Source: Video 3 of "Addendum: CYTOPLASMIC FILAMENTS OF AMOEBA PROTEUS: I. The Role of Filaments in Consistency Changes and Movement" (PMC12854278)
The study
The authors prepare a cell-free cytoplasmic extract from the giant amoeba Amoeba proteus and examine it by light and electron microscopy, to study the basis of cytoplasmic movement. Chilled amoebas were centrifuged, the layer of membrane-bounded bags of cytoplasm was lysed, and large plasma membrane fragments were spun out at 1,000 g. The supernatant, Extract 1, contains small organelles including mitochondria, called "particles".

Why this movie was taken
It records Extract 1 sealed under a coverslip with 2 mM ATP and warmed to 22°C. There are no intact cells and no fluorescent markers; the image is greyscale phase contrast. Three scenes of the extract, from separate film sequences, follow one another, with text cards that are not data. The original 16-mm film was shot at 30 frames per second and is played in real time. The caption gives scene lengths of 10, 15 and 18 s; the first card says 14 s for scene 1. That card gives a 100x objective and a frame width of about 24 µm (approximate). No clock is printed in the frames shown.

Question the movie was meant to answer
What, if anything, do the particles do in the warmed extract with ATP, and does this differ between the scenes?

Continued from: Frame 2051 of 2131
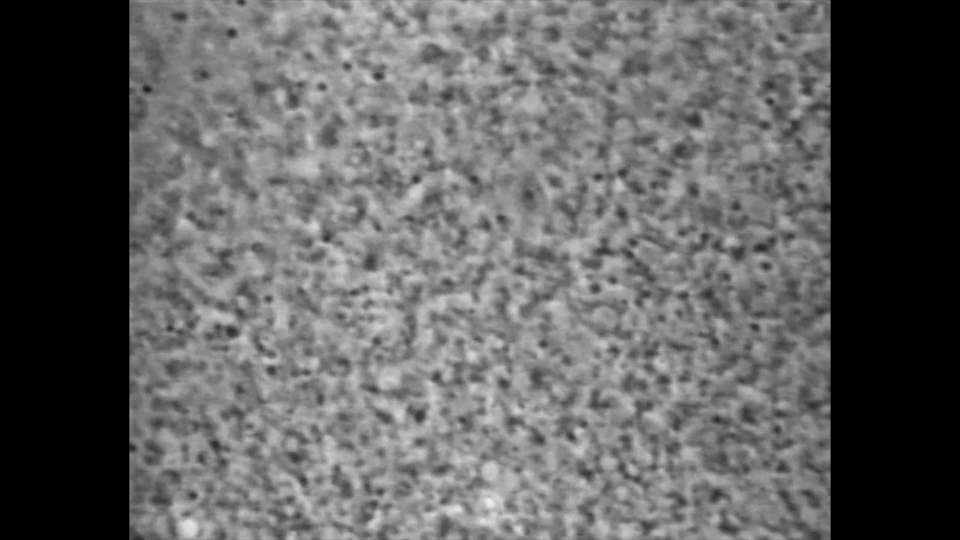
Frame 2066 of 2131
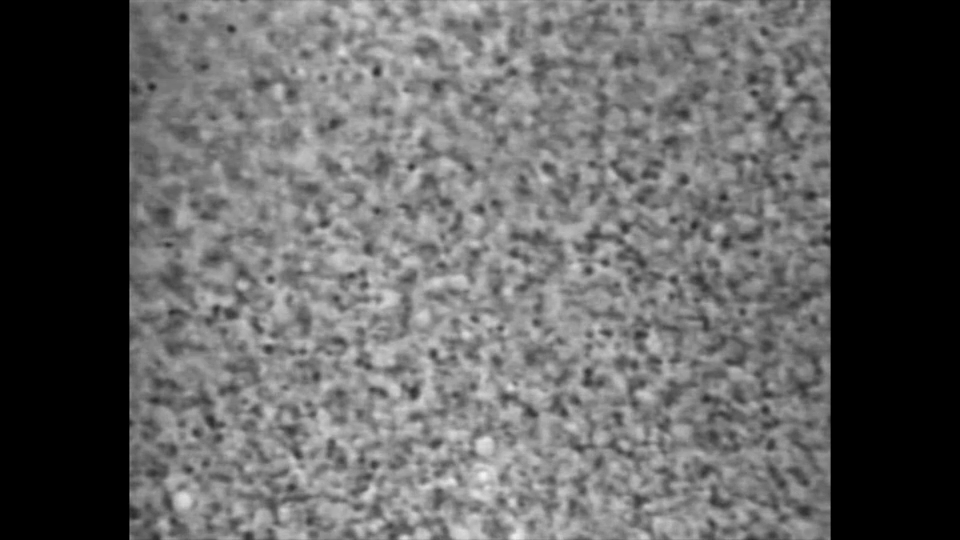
The dense mass keeps compacting, and the shortening runs mainly along its direction of travel. Over about half a second, pale, probably vesicular bodies deep in the mass advance about 0.8 to 0.9 µm toward the particle-poor corner. Organelles midway move roughly 0.5 to 0.7 µm, and those bordering the corner at most about 0.3 µm. Bodies some 18 µm apart along this line therefore close by about 4 to 5%.

Across it the material shortens too, by about 2% in the same time averaged over the field, although two deep vesicles about 10 µm apart barely change their spacing. The mass is therefore not bulging sideways as it shortens. It must thicken in depth or lose fluid between the particles, though neither is visible.

A cross-linked network shortened by myosin could do this, with the slower border material acting as anchor or load. The deep organelles still travel at about 1.6 µm/s, so contraction, or a push from outside the view, has not run down. No group recoils, which gives no sign of a link snapping here.

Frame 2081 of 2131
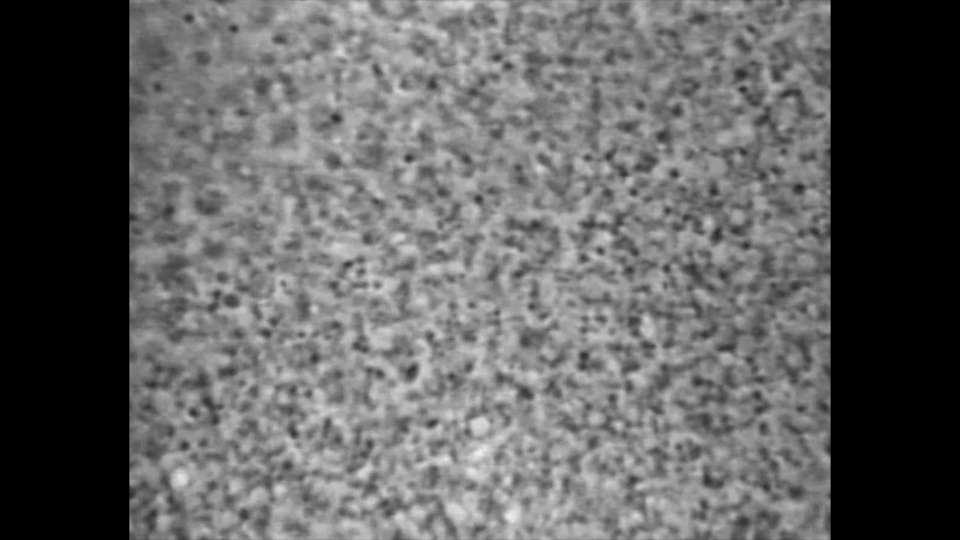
The dense mass keeps shortening along its direction of travel, but the drive behind it is now weakening. Deep in the mass, two pale, probably vesicular bodies advance about 0.7 µm in half a second, slowing from nearly 2 µm/s to about 1 µm/s. Organelles farther along move roughly 0.3 to 0.7 µm, and those in the particle-poor corner only 0.1 to 0.2 µm, mostly sideways, so bodies about 20 µm apart close by another 4%.

The two vesicles keep their 10 µm spacing across this direction. A pale neighbour of one blurs while a dark particle elsewhere sharpens, so some material is probably shifting in depth, the thickening suggested earlier, although tumbling could contribute.

Smooth slowing without recoil fits an actin–myosin mesh that meets more resistance as its filaments crowd together and cross-link, or whose pull is fading. A dying push from outside the view remains possible.

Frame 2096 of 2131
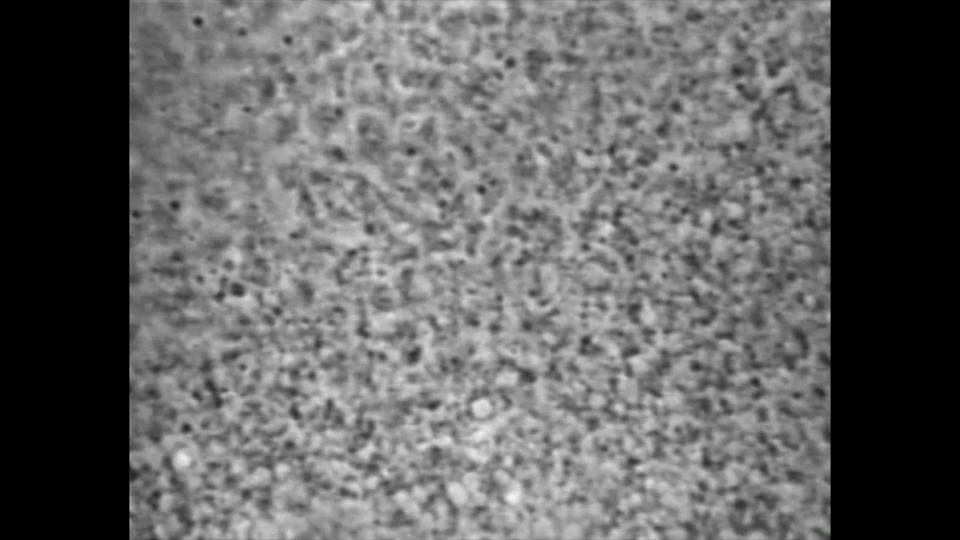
The dense mass goes on shortening while the travel of its deep part continues to slow, to about 1.0 to 1.2 µm/s. Two deep, probably vesicular bodies advance about 0.6 µm in half a second, organelles midway about 0.4 µm, and those nearer the particle-poor corner 0.15 to 0.25 µm. Bodies some 16 µm apart along this line close by a little over 4%, so the rate of shortening has dropped less than the speed. Slower travel can therefore come partly from a change in where the mass is held, and not only from a weaker pull.

The corner's organelles now move about 0.3 µm across that line, toward the denser material, and slip about 0.1 µm back against the advance. A simple push from behind should carry them forward, so this modestly favours actin–myosin pulling material together from more than one side, though flow circulating around the mass could do it.

The two vesicles keep their 10 µm spacing, so shortening remains uneven in direction. No recoil appears, and whether the mass has set into a gel is still untested.

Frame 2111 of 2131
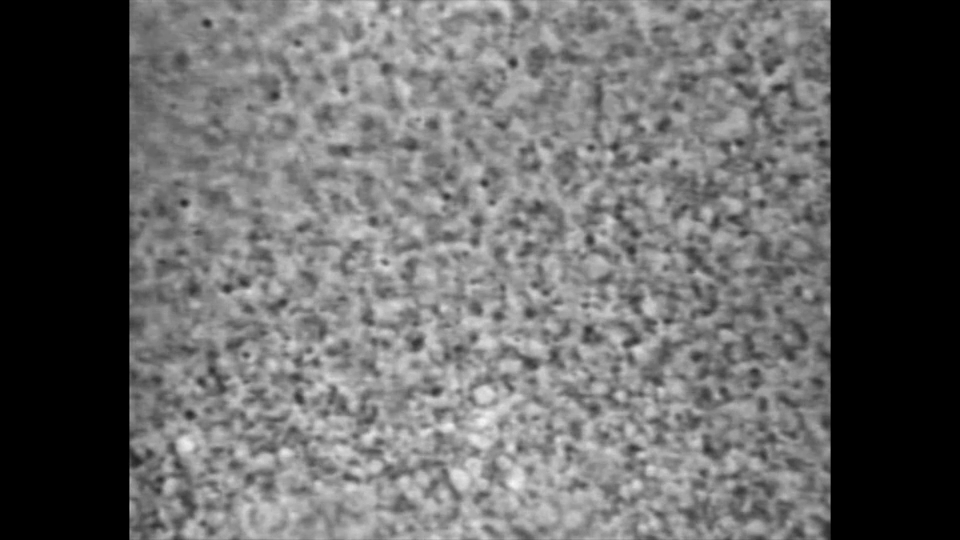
The dense mass is still shortening, but it is running down gradually. Deep, probably vesicular bodies advance about 0.4 µm in half a second, roughly 0.8 µm/s, against about 1.0 µm/s in the previous interval. Shortening along the line of travel has eased from about 8% to 7% per second. The corner's organelles barely move along this line, and bodies 15 µm apart close by about 3 to 4%.

Across it, the corner's particles again move about 0.3 µm toward the dense material, while those some 10 µm farther along move only about 0.1 µm, a closing of roughly 2%. Averaged over the field the crosswise shortening is smaller, under 1%, and the two deep vesicles nearly keep their 10 µm spacing. Closing in both directions weakens my suggestion of flow merely circulating in the plane, because material must thicken in depth or lose fluid. Some dark particles blur, which fits shifting depth.

Actin–myosin pulling a connected mesh inward fits best, meeting more resistance as it packs. A push with material escaping in depth is possible. No strand snaps visibly.

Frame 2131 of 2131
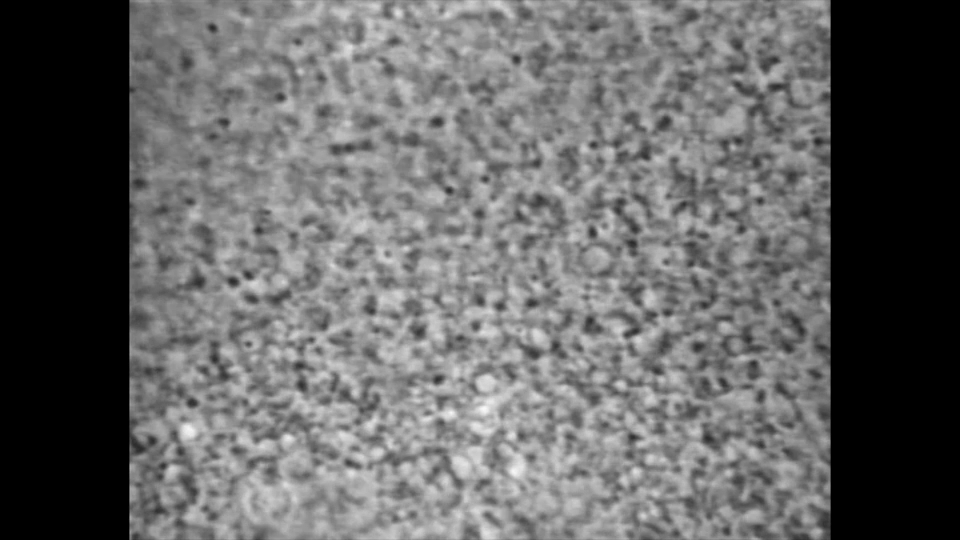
The dense mass is still shortening as the film ends, but more slowly. Deep, probably vesicular bodies advance about 0.4 µm in two-thirds of a second, roughly 0.6 to 0.7 µm/s, continuing a smooth decline. The outermost organelles in the particle-poor corner now move about 0.15 µm back toward them and 0.2 µm sideways toward denser material. Bodies about 14 µm apart therefore close by about 4%, and neither a stage shift nor a simple push explains both ends approaching. The vesicles keep their roughly 10 µm crosswise spacing, while ringed bodies sharpen, probably moving in depth.

An actin–myosin mesh stiffening as it compacts would fit, although ATP use or local calcium could also limit it, and converging flow escaping in depth remains possible.

Across the scenes, the organelles drift and turn together, then fan apart and surge, then, after a slow strain and a break in filming, converge strongly. Contraction is best supported in the third. One straight solo run in the second resembles a saltation and its closing backward jerk resembles a recoil, but neither is certain, and gelation was not tested.

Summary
In this extract, actin filaments and myosin probably form a mesh too fine for phase contrast, which pulls trapped organelles along using ATP. Times assume 30 frames per second and include the cards.

In scene 1 (about 8 to 22 s), dispersed organelles flowed together, speeding up from about 1 to 4 µm/s, swinging round by some 160 degrees, then slowing to 0.5 µm/s. In scene 2 (about 30 to 45 s), neighbouring bodies fanned apart at about 1 µm/s. One particle ran 3.3 µm past its neighbours in 1.3 s, and a surge of 3.5 to 5 µm/s lasted about 3 s.

In scene 3 (about 53 to 71 s), the material first strained slowly, shortening about 6% along one axis with almost no loss of area. After a probable stop of the camera near 62 s, a dense mass swept in at 10 to 18 µm/s and condensed. In its last 6 s in view, tracked material shrank to about 40% of its area, while its deep organelles slowed smoothly to about 0.7 µm/s. No intact cell was needed, although passive flow was not excluded.

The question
Partly answered. The particles do move in the warmed extract with ATP, and the scenes differ. Scene 1 shows shared, turning flow with shear (frames 241 to 651), scene 2 diverging paths and a surge (896 to 1336), and scene 3 slow strain (1581 to 1851), then convergence (1945 to 2131). Shrinkage along both axes of the plane supports contraction best.

Scene 1 gave no clear single-particle saltation. The solo run in scene 2 (1117 to 1157) is a candidate, but it could belong to a faster layer. A backward jerk at the end of scene 2 may be recoil or a knock. Gelation was not tested, and much of the crowding happened before the dense mass came into view. The scenes are separate sequences, so they do not give a time course. The authors' film of cold extract, treated the same way, shows no strain or directed flow, so warming, ATP or both matter; a warm view without ATP would be needed to separate them.

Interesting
First, the dense mass shortened unevenly: about 10% per second along its line of travel and 5% across it at first, falling to 7% and under 2%. Its mesh may be aligned or anchored. I am fairly sure of the unevenness, but not its cause. Mapping displacement in three dimensions with labelled actin, with and without a myosin inhibitor, would test this.

Second, organelles in the slow parts of the warm extract stray from their neighbours hardly more than in the cold extract: about 0.15 against 0.13 µm in 0.8 s. Small wandering therefore does not reveal a new gel; coordinated strain does. Confidence is moderate. Tracking inert beads before and after warming, and after severing filaments, would show whether the medium stiffens.

Third, most pale vesicles and dark organelles moved with the surrounding material, yet one particle in scene 2 broke ranks. This suggests passive trapping in a shared mesh, with occasional direct pulling. Confidence in the run is high and in its cause low. Focusing through the depth at high speed would tell a motor-driven run from a sliding layer.

